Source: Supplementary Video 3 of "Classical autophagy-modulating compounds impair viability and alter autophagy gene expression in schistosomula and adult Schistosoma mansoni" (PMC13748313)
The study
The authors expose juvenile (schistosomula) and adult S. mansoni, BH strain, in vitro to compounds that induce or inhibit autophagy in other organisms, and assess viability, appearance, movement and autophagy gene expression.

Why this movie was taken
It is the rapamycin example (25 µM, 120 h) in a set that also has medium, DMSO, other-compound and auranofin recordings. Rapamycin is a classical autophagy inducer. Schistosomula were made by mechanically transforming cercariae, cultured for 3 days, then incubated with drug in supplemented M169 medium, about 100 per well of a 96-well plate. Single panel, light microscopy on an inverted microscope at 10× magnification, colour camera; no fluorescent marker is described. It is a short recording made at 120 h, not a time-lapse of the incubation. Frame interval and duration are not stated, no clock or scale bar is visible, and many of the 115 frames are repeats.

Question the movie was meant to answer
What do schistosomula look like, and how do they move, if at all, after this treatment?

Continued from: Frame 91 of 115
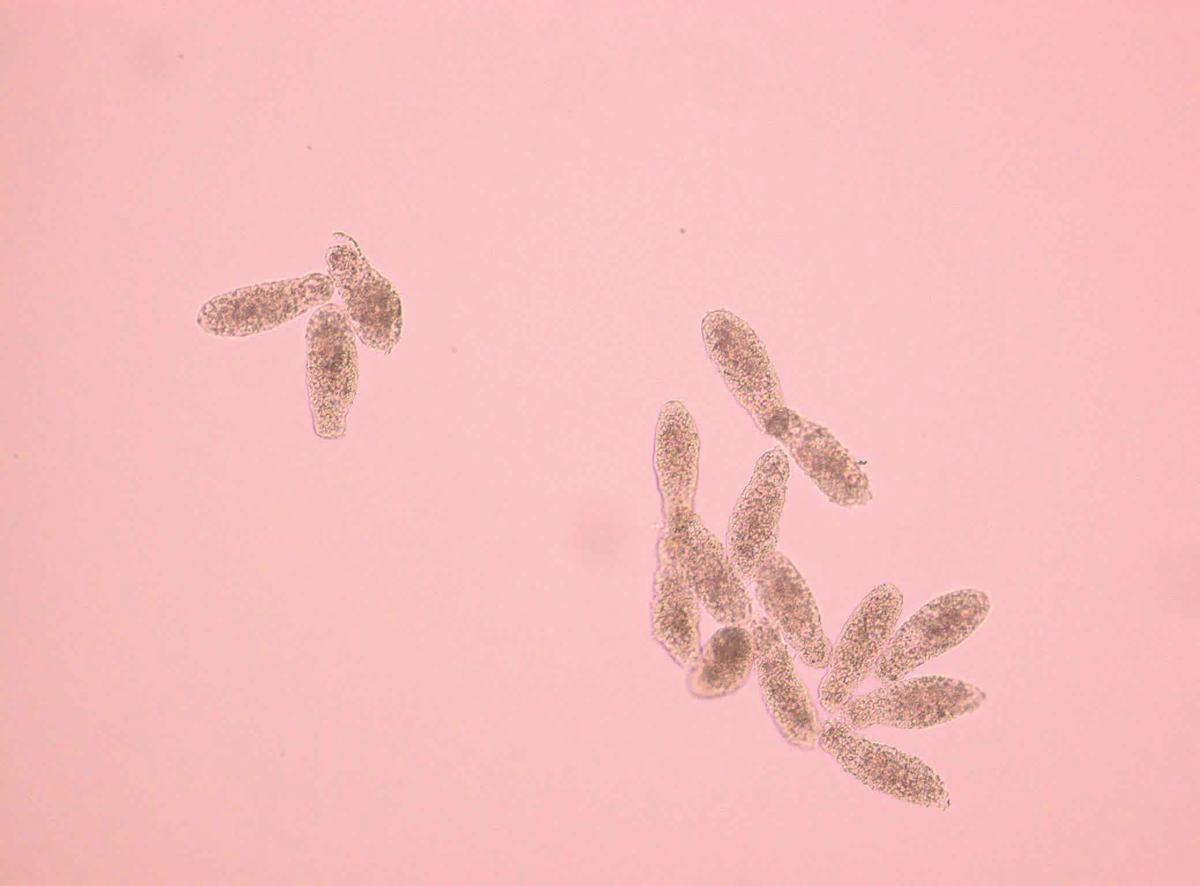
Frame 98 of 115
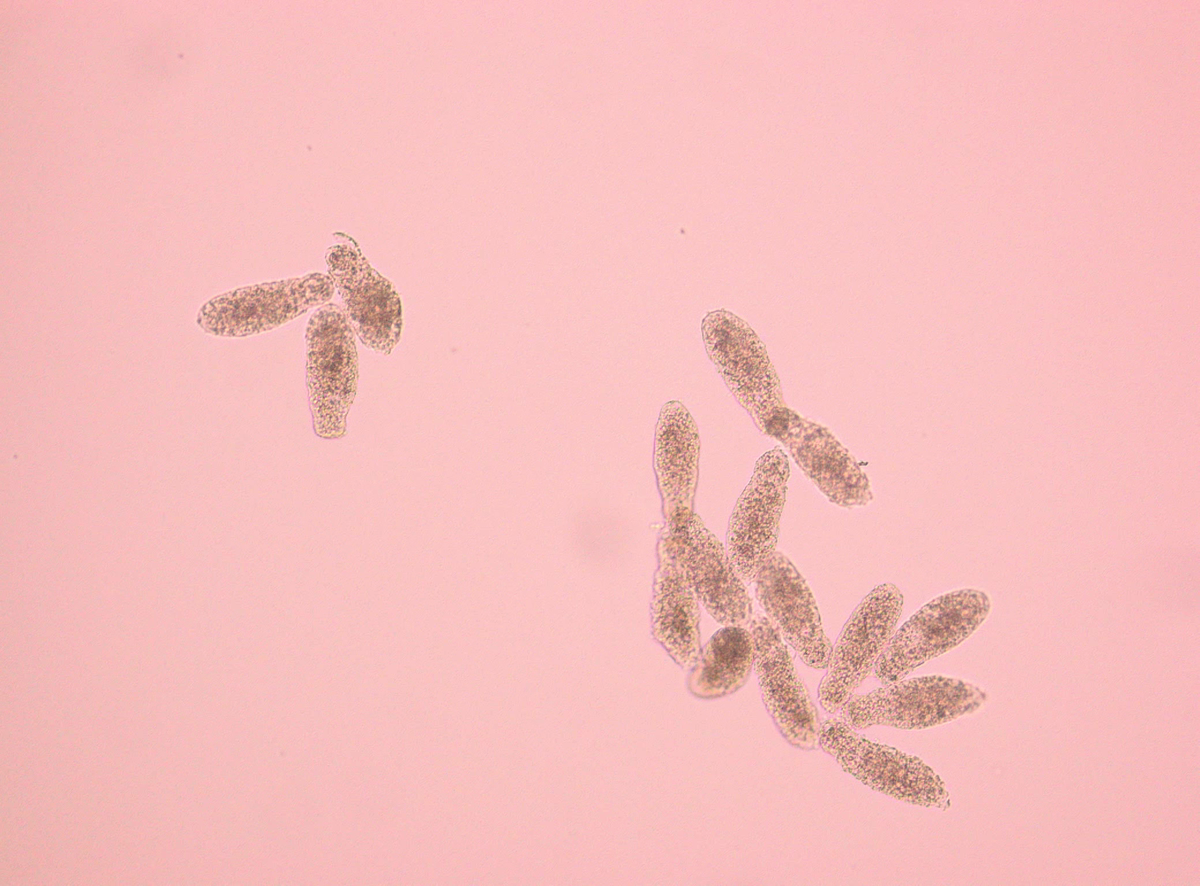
The schistosomula did not visibly change over these seven frames. All sixteen keep their length, curvature and contacts, and neither worm of the end-to-end pair bends or moves its free end. No detectable movement remains the finding, with paralysis, death and rest still not separable. The granules look a little crisper, but so does the empty medium, so this is image quality and not new vacuoles.

Where the uppermost worm of the chain meets the two below, a few pale particles lie just outside the body margins, and the outer worm of that lower pair has an uneven, wavy edge. The particles could be shed tegument or leaked contents, or only debris caught at the contact; the wavy edge could be local blebbing or wrinkling over contracted muscle. Neither spreads here, so any surface damage probably arose earlier in the 120 h and is not visibly advancing. Earlier notes of no shedding hold only for new material during the recording.

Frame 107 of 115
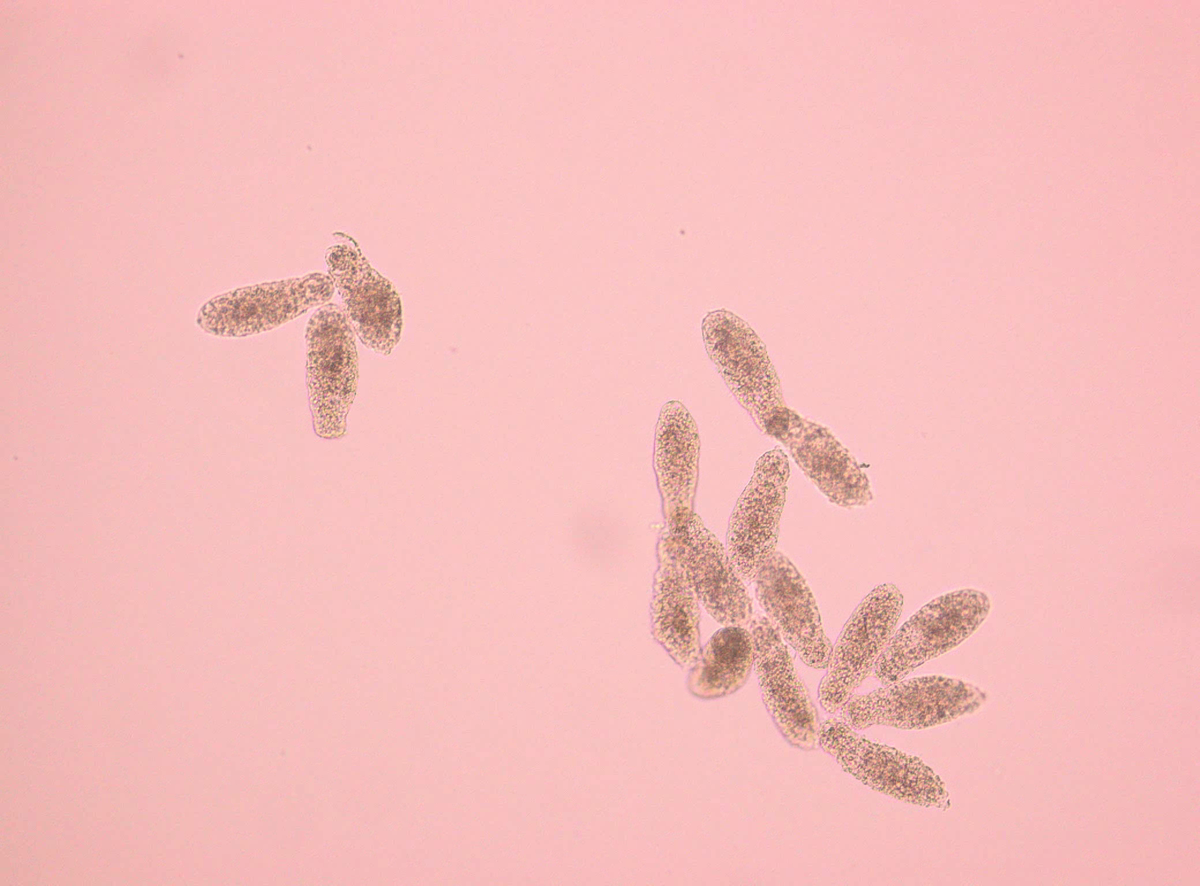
The schistosomula did not visibly change over these nine frames. All sixteen keep their length, curvature and contacts, and the squared-off end in the three-worm group neither extends nor withdraws. Fine differences between frames appear in the empty medium too and are larger over the granular bodies, but outlines and granule layout stay fixed, so they fit noise and compression of fine texture rather than muscle twitching or granule movement. The pale particles and wavy margin at the lower pair in the chain also stay as they were, so surface damage is still not visibly advancing. No detectable movement remains the finding, with paralysis, death and rest not separable.

Most worms carry a darker band or patch in mid-body and a paler margin. The band could be gut contents, denser central tissue or simply the thickest part of the body. Hemozoin, the dark pigment left from digested blood, cannot be assumed, because the culture description mentions no red cells.

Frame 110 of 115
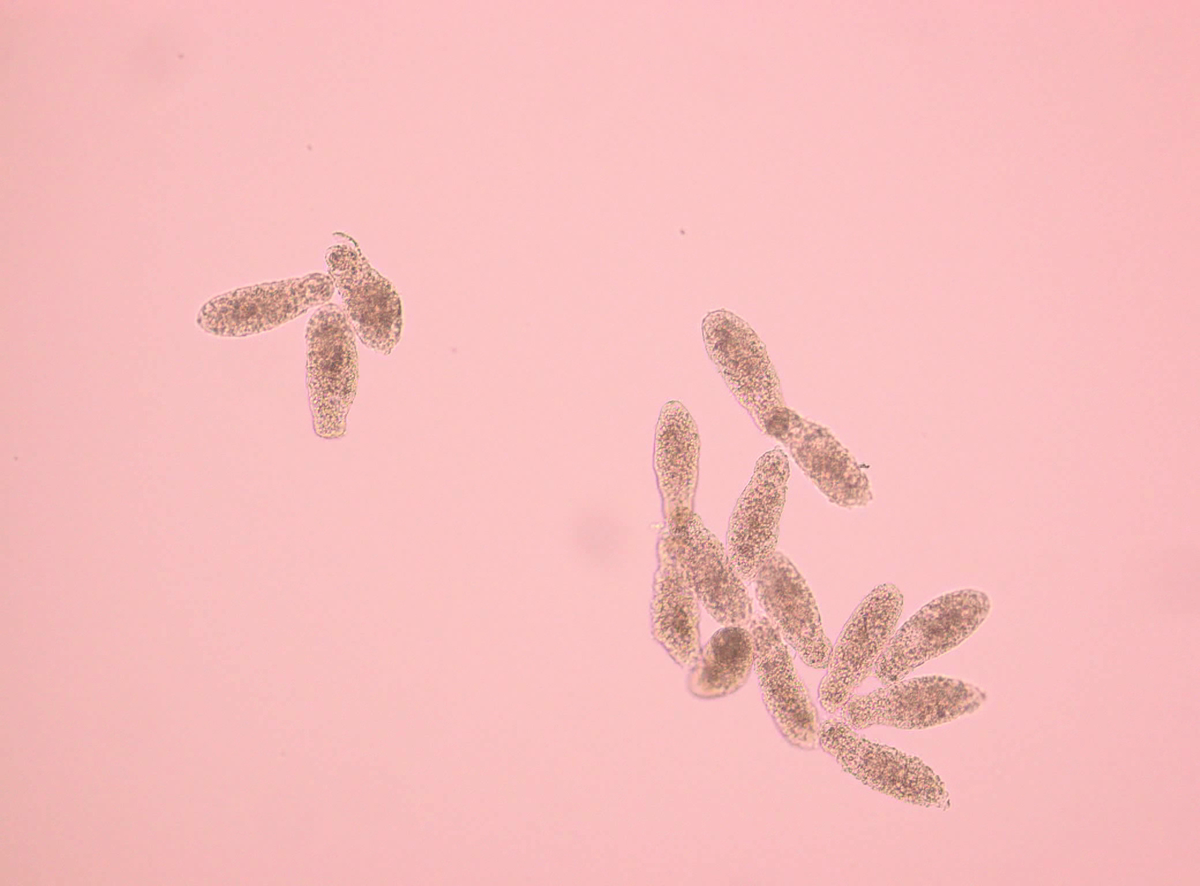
The schistosomula did not visibly change over these three frames. All sixteen keep their length, curvature and contacts, so no detectable movement remains the finding, with paralysis, death and rest not separable.

Within the fan of four, the lowest worm has a rough margin and a small dark projection at its tip, while two of its neighbours are smoother and rounded. Worms sharing the same well therefore differ in surface condition yet are equally still, so the stillness does not seem to depend on obvious surface damage. The ragged tips could be drug injury, or possibly a trace of the tail break made during transformation, though that wound normally seals early.

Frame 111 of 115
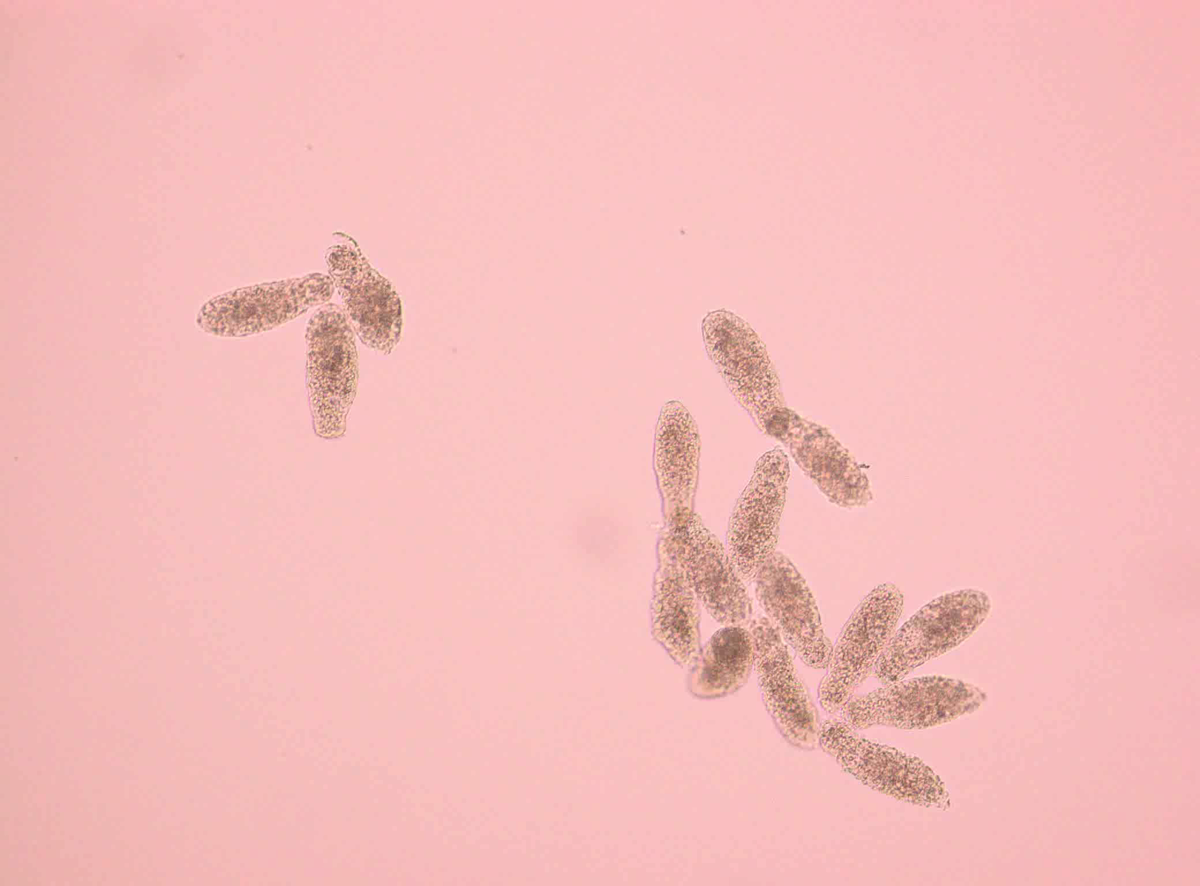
The schistosomula did not visibly change over this single-frame step. All sixteen keep their length, curvature and contacts, and the slightly blockier granule texture appears in the empty medium too, so it is compression and not vacuoles forming. No detectable movement remains the finding, with paralysis, death and rest not separable.

Where the end-to-end pair meets, the dark spot is compact and bounded by the rounded rims of the two body ends, and it absorbs roughly as much light as those two ends added together. That fits one end lying over the other, and a local contraction is not needed to explain it. The two worms keep the same overlap, so neither is pulling away or pushing further across its neighbour. Focusing through the junction would confirm which end lies on top.

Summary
Schistosomula normally lengthen, shorten and bend by working body-wall muscle beneath a syncytial tegument. From frame 1 to frame 111, all sixteen keep their length, curvature and contacts, and their granules keep their layout, with no resolvable contraction. Most are stout and granular with continuous margins; one is dense and folded, and a few have ragged ends. No damage visibly advances.

The only movement is passive. A dark tag beside one of the end-to-end pair slides along the flank by roughly a fifth of a worm length (frames 1, 30, 51, 91 and 111), and a speck far from the worms drifts the same way but less, so the tag is probably a loose particle. Each group of worms turns as a rigid unit by less than one degree, shifting body ends by little more than a hundredth of a worm length: the three-worm group mostly before frame 41, the larger group mostly between frames 66 and 85. Real time therefore passed while no body changed shape. In other eukaryotes rapamycin inhibits TORC1 and promotes autophagy; neither is visible here.

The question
After this treatment, the worms look stout, coarsely granular and mostly intact in outline, and none visibly moves by itself. In the study's medium and DMSO recordings most worms are pale and slender, with discrete gut contents visible, and they bend, stretch and shorten within tens of frames. The rapamycin worms are roughly two and a half times denser and resemble the still, granular worms of the auranofin positive control. Heavy granulation without movement scores at or near the bottom of a common viability scale, where dead worms are also rough-edged [PMC6375649], so death or severe damage is more likely than a quiet spell. The interval is unknown and may differ between recordings, so slow or occasional movement could be missed, and flame-cell beating is unresolvable. The movie does not show whether the worms are alive, whether autophagy rose, or how rapamycin would have caused this. Those need viability assays and autophagy markers.

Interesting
First, the worms touch, mostly at their ends, and each group turns as one unit, so they are probably joined rather than merely lying close. Worms in the auranofin and bafilomycin recordings also form still, touching chains, while most medium and DMSO worms lie apart. Active sucker grip is therefore a less likely explanation than sticky or damaged tegument, though wells may have settled differently. Gentle flushing and scanning electron microscopy of contacts would test this.

Second, the curved strand in the three-worm group runs into that worm's flank and may be tegument lifted from the body. Similar dark-edged strands peel from worms in the auranofin recording, so I favour lifted tegument with moderate confidence. Electron microscopy or a membrane stain would separate it from debris.

Third, the folded worm has a pale, granule-poor border along one side (frames 1 to 111). Its inner tissue may have shrunk from the body wall, or its tegument may have swollen. I am fairly sure of the border but not its cause, since tilt or defocus could contribute. Electron microscopy and a membrane-integrity dye would help.

